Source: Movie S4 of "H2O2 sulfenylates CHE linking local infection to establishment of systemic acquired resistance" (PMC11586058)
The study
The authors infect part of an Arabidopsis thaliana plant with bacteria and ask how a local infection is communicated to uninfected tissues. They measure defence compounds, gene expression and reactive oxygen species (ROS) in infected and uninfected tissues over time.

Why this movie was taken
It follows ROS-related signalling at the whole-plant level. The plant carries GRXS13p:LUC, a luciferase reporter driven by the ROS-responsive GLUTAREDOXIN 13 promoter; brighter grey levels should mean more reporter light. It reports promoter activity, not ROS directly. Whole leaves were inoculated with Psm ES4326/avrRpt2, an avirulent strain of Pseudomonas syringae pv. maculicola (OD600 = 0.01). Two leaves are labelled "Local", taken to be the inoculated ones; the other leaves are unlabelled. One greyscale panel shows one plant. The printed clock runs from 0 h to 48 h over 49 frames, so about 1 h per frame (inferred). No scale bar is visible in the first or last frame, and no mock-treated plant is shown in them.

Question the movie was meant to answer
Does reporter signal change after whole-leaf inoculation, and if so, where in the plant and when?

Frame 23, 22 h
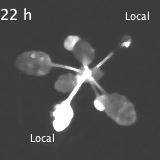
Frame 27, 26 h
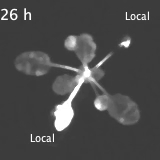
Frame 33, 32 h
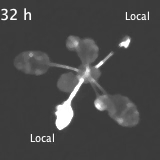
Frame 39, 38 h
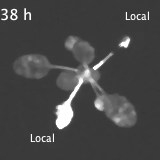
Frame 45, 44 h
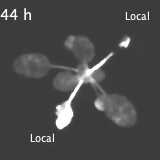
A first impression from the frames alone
The revived petiole brightens from the stem outward, away from the source expected in the dying blade. Frames: the petiole is dim at 18-20 h, then its strongest part is on the stem side. The saturated stretch lengthens toward the blade (35 h, 42 h, 44 h, 48 h), while the end next to the dark gap stays weakest. At 3-5 h activation ran the other way. The notes suggest a cue from dying tissue or spreading bacteria, but a source at the gap should make that end strongest. Inference: the second activation may be fed from the stem or the surviving Local leaf, or may reflect more living cells near the stem. Uncovering by young leaves explains the stem-end gap filling at 39-43 h but not the gain on the exposed blade side. A mid-petiole step at 35-41 h may be partly a display-saturation edge.

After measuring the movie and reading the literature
Dying leaf's stalk brightens nearly as one
In one plant, the stalk of a collapsed infected leaf glows again and is brightest near the stem, but its measurable part does not brighten from the stem outward, so the apparent spread is mostly a fixed brightness slope meeting the display limit.

This rests on one petiole in one plant, and its stem-side half cannot be timed: those pixels are white or covered by young leaves during much of the late rise. There is no viability stain, labelled bacterium or mock plant.

The inoculated leaf lights up, collapses at 13-15 h and leaves a stump separated by a dark gap from a blade remnant. The stump brightens again, as the first reader said: mid-petiole levels go from 146 at 20 h to 222 at 24 h, sag to 173 at 30 h and reach 252 by 45 h. It is brighter toward the stem at 13 of 13 times sampled.

The spread from the stem outward fails where it can be tested. Between 35 and 46 h, pixels 20-29 reach half-rise at 42.5-43.2 h, and the two pixels by the gap do so about three hours earlier. The order runs opposite to the claim (rho -0.83), and removing the whole-image change at 43 h does not alter that. The same measurement recovers the real inward run of the first activation and every simulated outward front of 1-4 h. One gain applied to the 35 h profile places the saturated edge within two pixels up to 48 h. A slope that brightens and clips at white looks like an advancing bar. The slope existed by 15-18 h, as the blade side faded.

Some measurements go against a simple account. The gain is not uniform: it favours the gap at 35-42 h and the stem at 43-46 h. From 20 to 24 h it strongly favours the stem, roughly doubling there and not changing at the gap. Timing in that bout is not stem-first either, but a whole-image step at 21 h, shared with Movie S3, blurs it. A cue from the plant therefore stays possible for that bout. So does a cue from the blade in the late rise.

The revival itself may not depend on collapse: 6 of 6 local petioles with connected blades in S3, S5 and S6 also dip and recover, though by only 22 levels in one, and S5-S6 backgrounds shift late. What restarts the reporter is untested. No other movie opened has a severed petiole.

The paper's text and the figures viewed (Fig. 4, S7, S8, S9) do not show this reporter in petioles. The nearest paper follows an immune reporter out through the petiole before collapse. A real revival remains; its direction is mostly a display effect.

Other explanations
Not mutually exclusive; probabilities are for each contributing.

1. Fed from the stem or the surviving Local leaf. For: stem-weighted gain at 20-24 h and 43-46 h. Against: half-rise is not stem-first in either bout; the visible rosette centre falls from 255 to 202 at 28-35 h, though young leaves may cover it. 0.1 for the late rise, 0.25 for 20-24 h.

2. Cue from the dying blade or bacteria entering at the gap. For: px 30-31 lead by about 3 h, gain is gap-weighted at 35-42 h; the remnant rises from 181 at 20 h to 254 by 35 h. Against: the lead is about 2 px wide and 15-35 grey levels; no bacterial label. Low signal at the gap does not exclude it if few cells live there. 0.2.

3. Plant-wide time of day, luciferin or display change. For: 6 of 6 other local petioles, not cut off, also dip and recover; 12 h light/12 h dark; steps shared with S3. Against: minima range from 27 to 36 h, and the left systemic petiole in this plant keeps falling. 0.4 as a contributor to the revival.

4. Uncovering by young leaves. Explains px 0-12 only.

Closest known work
Nearest: PMC12830360 (opened). JISS1::LUC lights the petiole of the immune-challenged leaf at about 3 h, then adjacent leaves at about 4 h, before collapse; avrRpt2 leaves collapse at about 14 h. Same: luciferase, outward petiole signal, collapse time. Differs: jasmonate reporter; passages read show no revival after collapse. Left as new: only that one stump brightens again after its blade dies; since 6 of 6 connected petioles also recover, this is weak.

PMC13491305 (opened): review of that work, same direction.
PMC12452835 (opened): redox rhythm gating cell death; bears on the time-of-day rival; no petiole result in passages read.
PMC8667384 (opened): luminous P. syringae; discusses vascular spread.
PMC3859648 (opened): petiole, luciferase and biphasic not found.

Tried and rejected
- Saturated-edge position as a front: one gain reproduces it.
- 42->43 h whole-image step as the cause of the matching times: removing it leaves the order unchanged.
- Too little sensitivity: simulated fronts of 1-4 h are all recovered, as is the real inward run at 3-5 h.
- Petiole drift: under 1 px.
- Stem-side lengthening as spread: a blunt edge receding beside a young leaf.
- Strictly uniform gain: rejected too, since 35-42 h is gap-weighted and 43-46 h stem-weighted.
- Other petioles as replicates of direction: none is severed.

